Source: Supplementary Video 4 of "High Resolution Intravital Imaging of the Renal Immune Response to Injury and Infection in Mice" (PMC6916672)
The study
The authors set up intravital confocal imaging of the superficial kidney cortex in anaesthetised mice, with the exposed kidney held still by a low-vacuum suction window, to watch immune cells in unchallenged kidneys and after local injury or infection.

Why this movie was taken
It is part of the basic description of the unchallenged kidney. The mouse is a CX3CR1 GFP/+ reporter: green is GFP in CX3CR1-positive cells, which the paper calls renal mononuclear phagocytes. Red is blood vessels, labelled with an intravenous anti-CD31 antibody (eFluor 450, shown in red). The paper also says proximal tubules are autofluorescent. Single panel, 40x/1.0 objective with 0.5 zoom, recorded at 6 frames per second and exported at 24. The printed clock runs from 00:00:00 to 00:01:24 (h:min:s) in the usable frames. Scale bar 50 µm. The first and last frames show different fields; the caption does not explain this.

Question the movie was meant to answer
How are the CX3CR1-positive cells distributed in the renal cortex, and what do they look like relative to the vessels and surrounding tissue?

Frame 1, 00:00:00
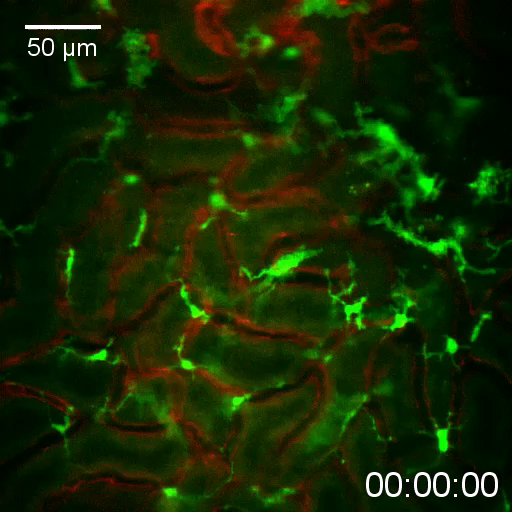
The superficial cortex of an unchallenged kidney packs tubules tightly, leaving only a thin interstitium for peritubular capillaries and resident immune cells. Tubule epithelium reclaims filtered solutes and water, and the capillaries carry them away. Injected anti-CD31 binds endothelium, so vessels appear as paired labelled walls around a dark, blood-filled lumen, curving around faintly autofluorescent tubules, many of them probably proximal.

CX3CR1-GFP marks the mononuclear phagocytes. Macrophages and dendritic cells both express this receptor for fractalkine (CX3CL1), so GFP alone does not separate them; circulating monocytes can carry it too. From other work, these cells sample their surroundings, clear debris and raise the alarm after injury. The movie asks how they are arranged before any insult.

Here they form a dispersed network rather than clusters. Many small bodies, roughly 10 µm across, sit along capillaries or in the corners between tubules and send thin branches along these borders, as expected of interstitial residents. Others are elongated against vessels. Toward one side, larger cells have broad, ruffled or heavily branched arbors where few vessels are in focus; they may lie nearer the capsule, which is a guess. The branched shapes fit resting sentinels, but one frame cannot show whether they are moving.

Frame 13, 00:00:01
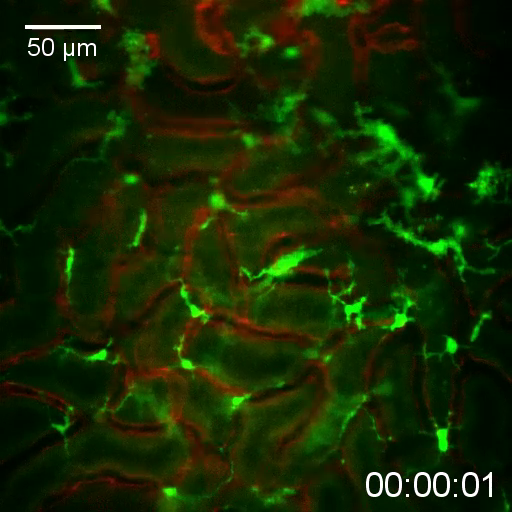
The phagocyte network holds its place over this second or so, apart from one brief visit to another depth. Just before 1 s, for a single time point, the large spindle-shaped cell beside a capillary shrinks, the two star-shaped cells lose their branches and the ruffled cell fades. A sixth of a second later nearly everything is back at the same capillary bends and tubule corners. Branches cannot retract and regrow that fast, so the whole kidney probably moved briefly through the focal plane.

The stillness otherwise is informative about one thing. Blood carries free cells along capillaries at hundreds of micrometres per second, so none of the cells that stay in view is drifting in the flow. Elongated cells against vessels could still be interstitial, or monocytes attached to or crawling on the endothelium. In kidney cortex patrolling monocytes crawl at about 9 µm per minute (PMC5742122), so crawling would not show yet, and the cells cannot be called immobile. One small GFP-positive body does appear at 1 s, beside a branch of the lower large arbor, for a single time point only; it may be a cell passing in the blood.

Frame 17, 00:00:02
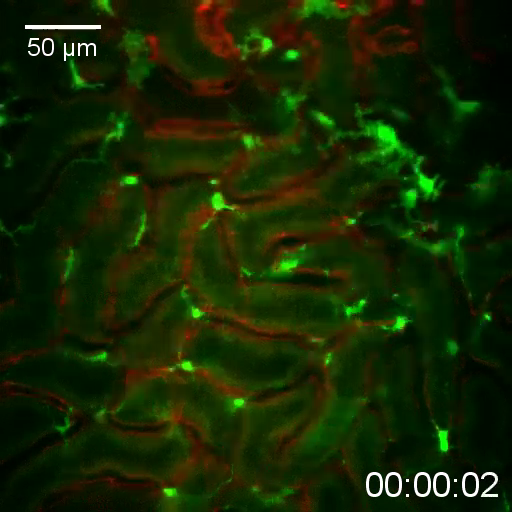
The phagocytes are seen at a different depth for the second time; they have not pulled in their branches. In a single frame step, about a sixth of a second, arbors thin or vanish across the whole field, while many bodies keep their places at capillary bends and tubule corners. Retraction would take far longer and would not strike every cell at once. The same change came a little under two seconds earlier, so a repeated movement of the kidney, such as breathing, fits better than a focus step.

The change shows how these cells fill the interstitium in three dimensions. The spindle-shaped cell beside the capillary shrinks to a short remnant, and two star-shaped cells lose most of their branches, so much of each cell lay in the previous plane. Other bodies sharpen, including some next to the upper large arbor, which itself persists. Another large arbor and the ruffled cell fade as faint tubule outlines emerge nearby. This fits a deeper view beneath superficial cells, but the direction remains uncertain.

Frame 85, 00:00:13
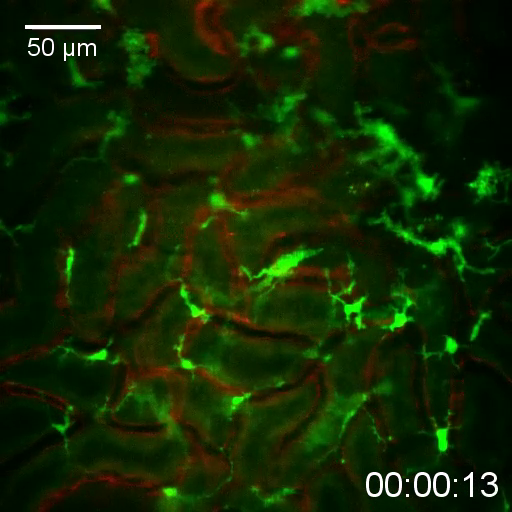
The phagocytes still have their full arbors, which confirms that the loss at 2 s was a passing change of depth and not retraction. The spindle-shaped cell again extends over roughly 50 µm beside its capillary at the very next time point, and the two star-shaped cells, the large arbor and the ruffled cell are back in their earlier places and shapes.

The same excursion then returns five more times by 12 s, every 1.7 to 2 s, sometimes weakly, and each is over within about a sixth of a second or two. So regular a rhythm suits breathing, near 30 to 35 breaths per minute, slow but plausible under anaesthesia. Between breaths the network holds still: bodies stay anchored at capillary bends and tubule corners, and fine processes keep running along the tubule borders, in places nearly bridging neighbouring cells. This suits resident sentinels that cover the interstitium with stable arbors, though slow probing by branch tips would need minutes to show.

Capillary lumens change separately. The curved vessel near the upper tubules fills with anti-CD31 signal for seconds around 7 to 9 s and is dark again by 11 s, while the phagocytes stay equally sharp. The blood inside probably carries a varying amount of label, as unbound antibody or on CD31-bearing platelets and leukocytes; vessel calibre need not change.

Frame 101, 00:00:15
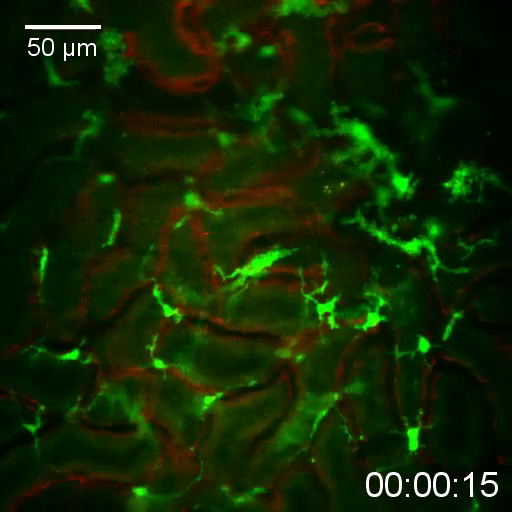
The phagocyte network stays intact through two kinds of displacement. Shortly after 13 s, and again at 15 s, the loss seen at 2 s repeats: the spindle-shaped cell shrinks to the same remnant and the star-shaped cells lose their branches. They are restored within about a sixth of a second, so the tissue again visits another depth and springs back, in step with the breathing-like rhythm of the preceding seconds.

By 15 s every phagocyte, capillary and tubule has also moved sideways together by nearly 20 µm. Crawling would shift cells relative to vessels, but they keep their places at capillary bends and tubule corners. The view has probably begun moving to neighbouring cortex, where further tubules and capillary walls appear beside the rectangular phagocyte.

Just before the shift, the curved vessel near the upper tubules loses its dark lumen within a frame or two and stays filled with anti-CD31 signal, while neighbouring phagocytes keep their focus. Labelled blood content entering the lumen explains this better than a change of depth, and nothing indicates constriction.

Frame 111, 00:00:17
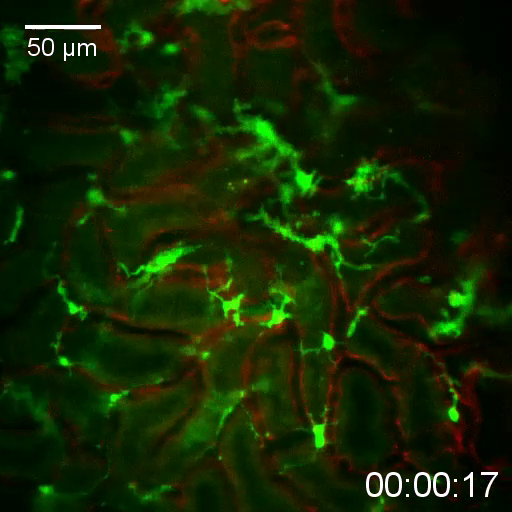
The phagocytes are not migrating. Their whole network, with its capillaries and tubules, slides a further 65 µm or so in under two seconds, steadily and without springing back. The spindle-shaped cell, the star-shaped pair and the rectangular cell keep their shapes and spacing, so the view is almost certainly being moved to neighbouring cortex, as suspected.

The same arrangement continues there. A small teardrop-shaped phagocyte trails a thin, beaded process some 35 µm along a capillary, and a bulkier pair or cluster lies beside the tubules. The ruffled cell appears to extend a long, curving process into the space next to it.

Labelled walls now emerge around and just below the large arbors as that region moves inward, joining capillaries that branch between tubules. The earlier impression that few vessels lie there was therefore probably partly an effect of the dim field edge, which weakens, without excluding, the guess that these cells sit nearer the capsule.

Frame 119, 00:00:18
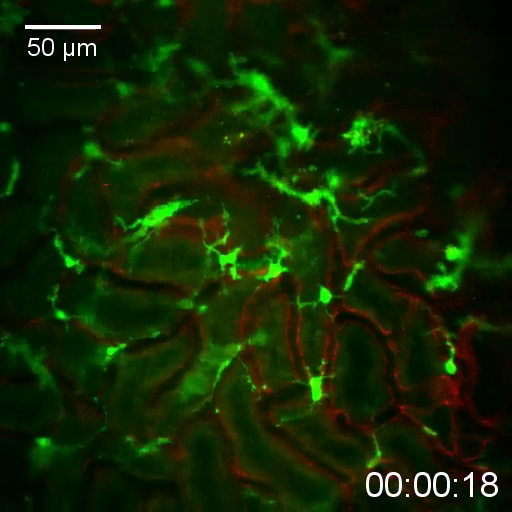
The phagocytes keep their places in the tissue while the view moves on across the cortex. The network holds still for about half a second, then slides some 30 µm together with its capillaries and tubules, roughly at right angles to the earlier shift. Spacing and branch shapes are unchanged, so this is again the view being moved, not migration.

The newly exposed cortex repeats the plan: elongated tubules bordered by capillaries with dark lumens, which join into a branching mesh near the teardrop-shaped cell. Two slender phagocytes lie along these borders, one with a thin process running between tubules. The rectangular cell, now well inside the field, sits in the wedge where tubules meet and sends fine processes outward along their borders, a position from which one cell could contact several tubules and capillaries.

Small specks between the large arbors, and in the ruffled cell, give signal in both channels and travel with the tissue. They may be autofluorescent lysosomes or ingested antibody, but the frames cannot tell.

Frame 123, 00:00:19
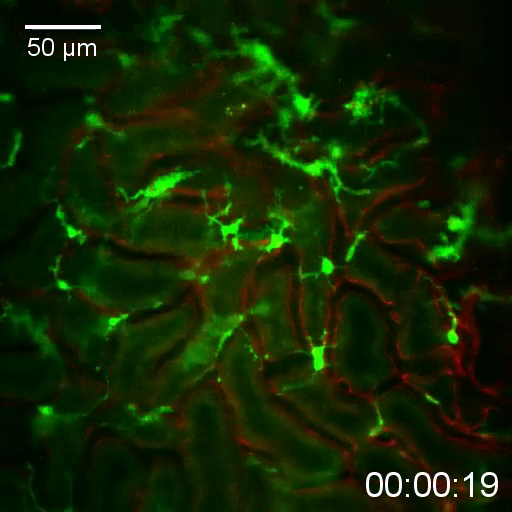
The phagocytes reveal their layering as the tissue moves through depth and the view slides nearly 20 µm further in the same direction. First, the slender phagocytes and the long process between tubules dim, along with nearby capillary walls, while the ruffled cell stays bright. A frame step later the reverse happens: the ruffled cell and the two-channel specks almost vanish, the spindle-shaped cell shrinks, and sharp endothelium appears around the ruffled cell and the large arbors. By 19 s all are back, too quickly for branches to regrow.

The ruffled cell and specks therefore lie at a different level from those capillaries, probably above them. That restores some support for the guess that this cell sits nearer the capsule. The large arbors persist at both levels, so they probably span more depth.

Beyond the slender phagocytes, a faint, thread-like GFP process comes into view, so the network continues there, although its cell body is not evident.

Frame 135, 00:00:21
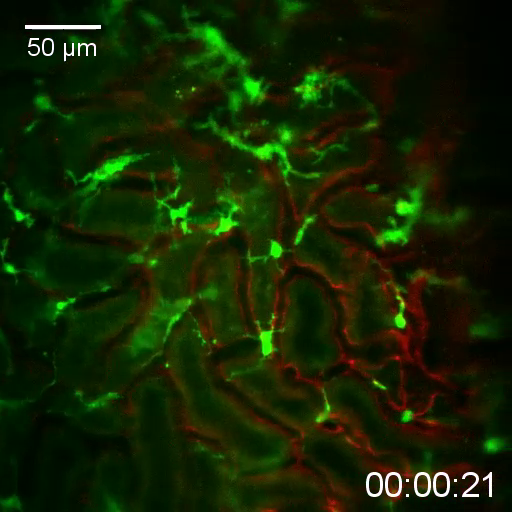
A CX3CR1-positive cell now travels through the peritubular capillaries, the first clear movement of a phagocyte relative to the tissue. Late in the 19th second a compact, bright body appears in the capillary that arches over the oval tubule next to the rectangular cell. It runs down that capillary, passes the vessel junction and the short, slender phagocyte, and by 21 s reaches the branching endothelial mesh below the teardrop-shaped cell.

It covers about 120 µm of tissue in 1.4 s, but very unevenly. The first 75 µm or so take only two frame steps, about 300 µm per second at the start, which suits a cell carried freely by capillary blood. Past the junction it drops to some 45 µm per second, and in the mesh to only a few micrometres per frame. Crawling takes minutes for such a distance, so blood flow is carrying it, most likely as a monocyte. The slowing may reflect slower flow where the vessels branch, squeezing, or touching the wall.

Its branched neighbours stay anchored, which separates circulating from resident cells. The view slides another 35 µm or so, with one more passing depth shift, and further GFP-positive cells enter at the edge.

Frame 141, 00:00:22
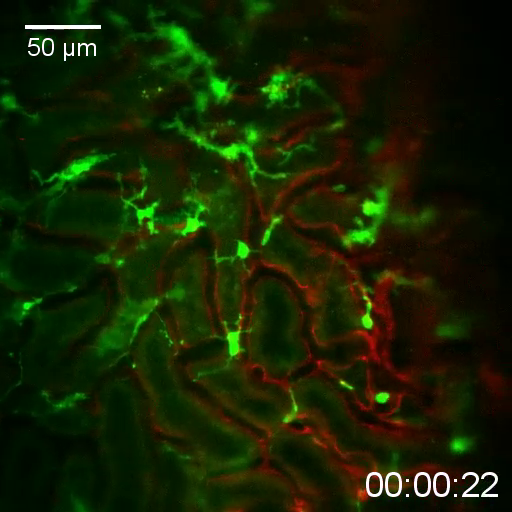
The travelling CX3CR1-positive cell slows and turns within the endothelial mesh below the teardrop-shaped phagocyte. Measured against that neighbour, it advances only about 13 µm in roughly a second, compared with about 120 µm in the 1.4 s before. Its path bends back toward the teardrop cell, and it ends as a bright, compact oval with labelled endothelium curving around it. The brightening may simply mean that more of the cell now lies in the focal plane.

This pace is still nearly a hundred times faster than the patrolling of monocytes along vessel walls, about 9 µm per minute in kidney cortex (PMC5742122), yet well below its own speed a second earlier. Slow local flow at a branch, squeezing through a tight bend, or brief rolling on the endothelium could each explain it; the frames cannot separate these.

The resident phagocytes keep their positions and arbors relative to capillaries and tubules while the view slides steadily by another 20 µm or so.

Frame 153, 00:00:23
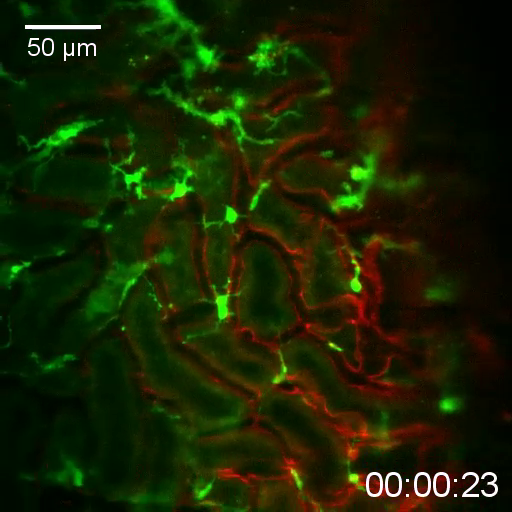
The circulating CX3CR1-positive cell leaves the imaged section of its capillary within about a third of a second of its last sighting. The endothelial loop that curved around it stays in view but is empty, while the teardrop-shaped phagocyte and capillary walls beside it remain sharp. The cell therefore probably moved on, carried into a segment above or below this plane. Its slowing was only a brief hold-up, which argues against firm arrest, though not between a tight bend, slow branch flow and short rolling.

A weak depth change then dims the ruffled cell and specks, and they recover. The view next slides about 25 µm, mostly late in the interval, with resident arbors and spacing unchanged.

New cortex shows more capillaries between tubules, with elongated GFP-positive cells along them, so the perivascular arrangement continues. A small round body beside a labelled wall travels with the tissue once visible; whether it is resident, adherent or the earlier traveller cannot be told.

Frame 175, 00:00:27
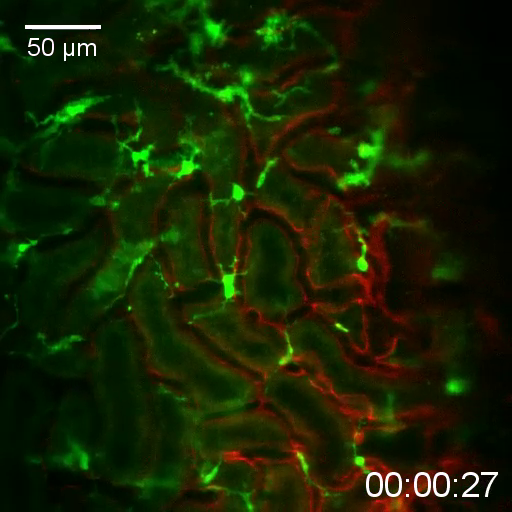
A second CX3CR1-positive cell probably passes beside the teardrop-shaped phagocyte. At 25 s, for one frame only, that phagocyte gains a bright, rounded lobe at its side toward the broad labelled vessel, while its beaded process and the neighbouring arbors stay unchanged and in focus. A sixth of a second earlier and later its outline is the usual one. A resident cell cannot swell and recover so fast, and the breathing-like excursions fall at other moments, so a cell swept past by the blood, most likely a monocyte, fits best. No approach or exit is seen, so its route is unknown and nothing shows that it slowed here, although it lies in the mesh where the earlier traveller did.

The resident network is otherwise stable. The view slides about 15 µm by 24 s, then rests. At 24 s and near 26 s brief depth changes trim the spindle-shaped and star-shaped cells, and they return with the same branches.

The small round body keeps its place beside the labelled wall for about four seconds, so it is not in free flow and is either resident or adherent. A branched phagocyte process enters along newly exposed capillaries.

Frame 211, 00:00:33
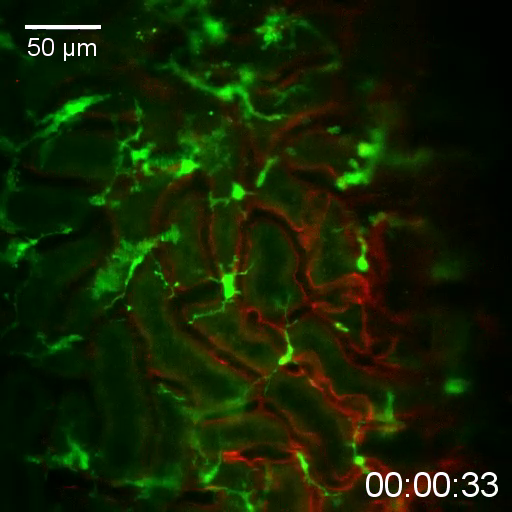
The phagocytes are seen at a slightly different depth from about 30 s on. Brief breathing-like excursions continue roughly every 1.75 s, but this change persists and builds over about three seconds, so a slow tissue drift or deliberate refocusing is more likely. The view itself is at rest, and cell bodies stay anchored at capillary bends and tubule corners.

The new level reveals more of single cells. The slender phagocyte beside the small dark lumen gains a thin, forked process reaching some 20 µm toward the oval tubule, and the rectangular cell's lower process becomes clearer. These are probably existing branches entering focus, not growth, which would need minutes for that length. A diffuse GFP patch beside the long process between tubules also resolves into a broad, feathery shape about 70 µm long, probably a phagocyte flattened over a tubule, which thin branches alone would not suggest.

The short, slender phagocyte in the capillary mesh stays put throughout, and no further circulating cell is evident.

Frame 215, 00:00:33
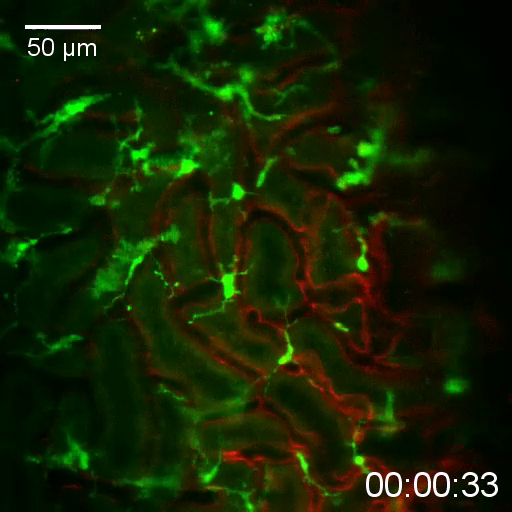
The phagocytes keep their positions and branch shapes through another brief excursion in depth. For about a sixth of a second the slender phagocyte beside the small dark lumen nearly disappears and the rectangular cell loses most of its branches but keeps its body. Both are restored at the next time point, far too quickly for retraction and regrowth.

The passing level, probably deeper, sharpens the anatomy. The feathery phagocyte gives way to a faint tubule outline in the same place, which supports the idea that it is flattened over a tubule. The teardrop cell's beaded process can be followed farther along its capillary, so more of this branch lies outside the usual plane. Beside it, the broad labelled band resolves into two walls around a dark lumen, so the usual plane probably grazes that capillary's endothelium; the vessel did not dilate.

The short phagocyte in the mesh stays in place, and no circulating GFP-positive cell is evident.

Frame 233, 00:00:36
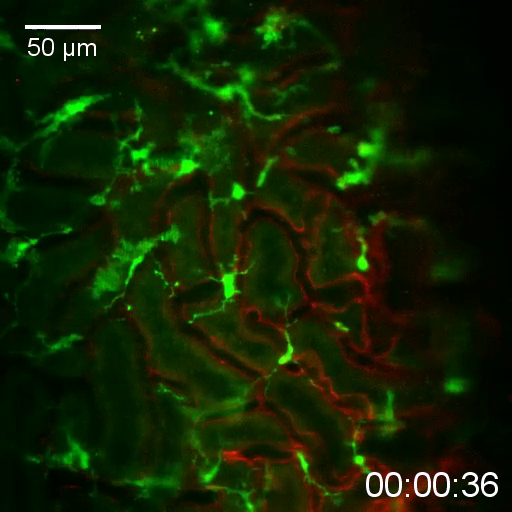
The phagocyte network stays anchored for another three seconds, with bodies and fine branches where they were, including the slender phagocyte's forked process and the short cell in the capillary mesh. At about 35 s one brief depth excursion again removes most branches, replaces the feathery cell with a tubule outline and extends the teardrop cell's beaded process along its capillary. Everything then returns, as expected for tissue springing back rather than cells reshaping.

That passing level also shows a thin GFP-positive process with small fragments near the bottom of the mesh. The same pieces appeared in the same place in earlier excursions, at 26, 30 and 33 s, and are hidden between them. Reappearing whenever that depth is visited, they are probably fixed branches of a resident at another level and not cells in the blood.

The capillary beside the oval tubule now shows a more continuous dark lumen down to its junction, while nearby endothelium looks thinner. Varying label in the blood or a small shift in the level at which the wall is cut could explain this, so it is not evidence of dilation.

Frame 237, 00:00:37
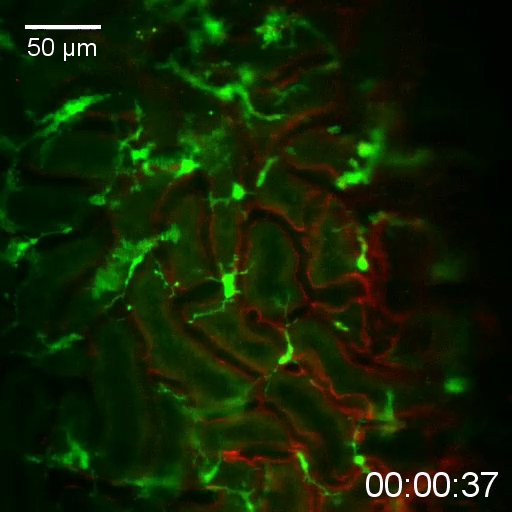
The resident phagocytes stay put, and another excursion lasting about a sixth of a second shows how single cells are layered around capillaries and tubules. At the passing level, probably deeper, the two star-shaped cells keep compact bodies with short, clawed branches, while the GFP-positive sheet between them and the lacy veil beside one of them disappear. A labelled capillary wall appears between the bodies instead. These cells therefore seem to combine a vessel-side body with thin sheets at another level, probably spread over tubule surfaces as suggested for the feathery cell, which again gives way to a tubule outline.

The upper large arbor meanwhile shows a process running down between tubules toward a capillary fork, supporting the idea that it spans more depth. Everything is back by the next time point, including the slender phagocyte's forked process.

This excursion comes about 1.75 s after the last one, keeping the regular rhythm, about 34 per minute, that points to breathing. No circulating GFP-positive cell is evident.

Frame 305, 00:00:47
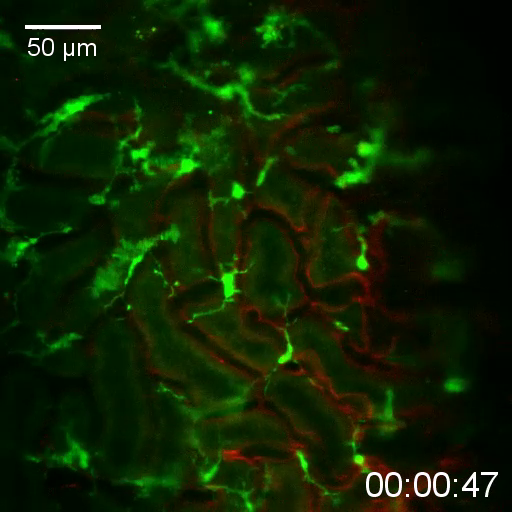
The phagocyte network holds its arrangement for ten seconds, the longest stretch so far without a lasting change of view. The rectangular cell keeps every side branch, the slender phagocyte keeps its forked process, and the feathery cell stays spread over its tubule. This fits residents with stable arbors, though slow remodelling of branch tips would still be hard to see.

The rest also tests the short, slender phagocyte in the capillary mesh. A monocyte patrolling at about 10 µm per minute would have advanced nearly 2 µm, yet this cell shows no clear displacement relative to the teardrop-shaped cell and capillary walls. It is therefore probably resident or firmly attached, although crawling cells can pause.

The anti-CD31 signal weakens somewhat in that mesh while GFP beside it stays bright. Bleaching or a slight depth drift is likelier than endothelial loss, since the vessel paths persist. No circulating GFP-positive cell is evident.

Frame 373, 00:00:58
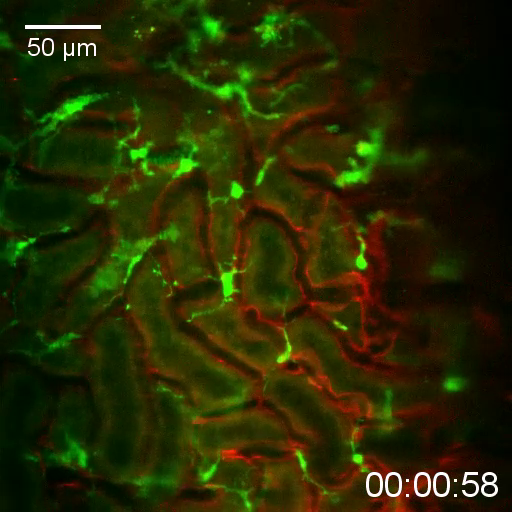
The phagocyte network stays in place while the anti-CD31 channel brightens more than threefold near 55 s, in several abrupt steps within about a second, most likely because laser power or detector gain was raised. Endothelium cannot make CD31 this fast, and fresh antibody would not arrive in jumps across the whole field. The tubule epithelium brightens too, as autofluorescence would, around darker centres that are probably tubule lumens. Capillary walls in the mesh reappear along their old paths, so the earlier weakening was not endothelial loss.

Breathing-like excursions continue. Each briefly hides the slender phagocyte's fork, thins the feathery cell over its tubule and shrinks the sheet between the star-shaped cells, then restores them. Between excursions these shapes stay much the same, again placing thin sheets and vessels at different levels.

At 50 s a compact GFP-positive body appears for one frame between the lower tubules, absent immediately before and after, and is probably a monocyte swept past in a capillary. The short phagocyte in the mesh has by contrast held still for about 21 s, when patrolling would have carried it roughly 3.5 µm. That strengthens the case that it is resident or firmly attached.

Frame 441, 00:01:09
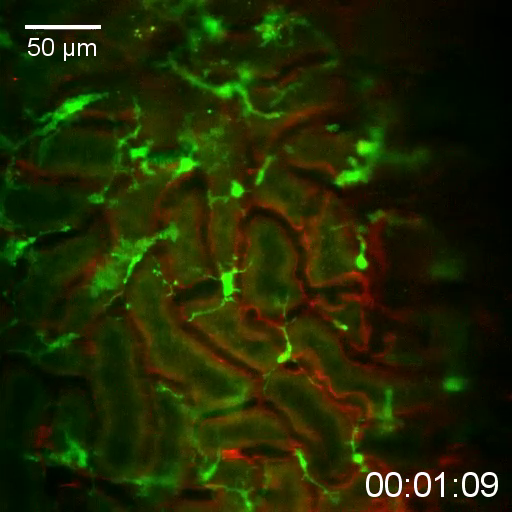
CX3CR1-positive cells pass through the capillaries while the residents hold their arrangement for another 11 seconds. At 59 s a bright, compact body sits for one frame in the capillary arching over the oval tubule, where the first traveller was seen, and at 1:06 another shows for one frame beside an elongated phagocyte near the lower capillaries. Neither is there a sixth of a second earlier or later, so both were probably monocytes carried by the blood. The short cell in the mesh has by contrast kept its place for about 32 s, when patrolling at 10 µm per minute would have carried it some 5 µm. Ordinary patrolling is therefore unlikely, though a firmly attached or paused cell remains possible.

Near 1:04 several capillaries fill with anti-CD31 label, most clearly between the rectangular cell and the oval tubule, and dark lumens return by 1:05 to 1:06. The filling is patchy, follows single capillary segments and changes within a frame or two, while phagocyte branches beside it stay in focus. A depth shift would blur both, so the blood inside is probably carrying more label, as unbound antibody in plasma or on CD31-bearing platelets and leukocytes. The overall label meanwhile fades steadily, as bleaching would.

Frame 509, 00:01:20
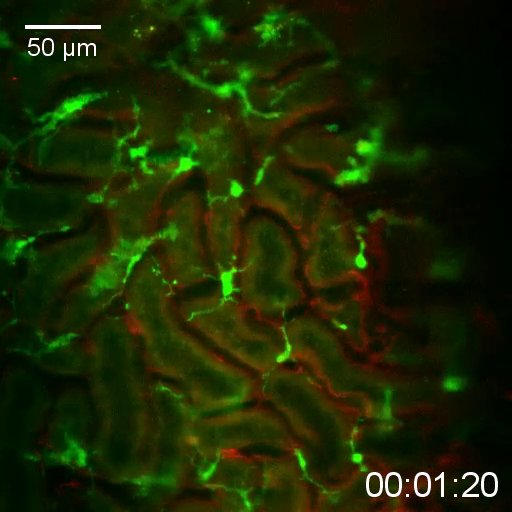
Another CX3CR1-positive cell travels through the peritubular capillaries, most likely a circulating monocyte, and it follows the first traveller's route. At 1:10 a compact body appears beside the rounded phagocyte above the oval tubule, is next seen in the capillary along that tubule, and reaches the short phagocyte about half a second after it appeared. That is roughly 110 µm, some 240 µm per second if it is one cell. It then slows to about 60 µm per second, rounds the lower bend of the mesh, turns back toward the teardrop-shaped cell and leaves the imaged section at 1:11, within a few micrometres of where the first one vanished. Two cells slowing along the same path suggest that vessel geometry or local flow sets the pace there, not a chance contact, though brief adhesion remains possible.

The short phagocyte has now held for about 43 s, when patrolling would have carried it some 7 µm, and the other residents keep their arbors.

Near 1:14 the capillaries between the slender and teardrop-shaped phagocytes again fill with anti-CD31 label, and lumens darken again over the next few seconds. The phagocytes stay in focus as the patches change, so varying blood content explains this better than grazed endothelium.

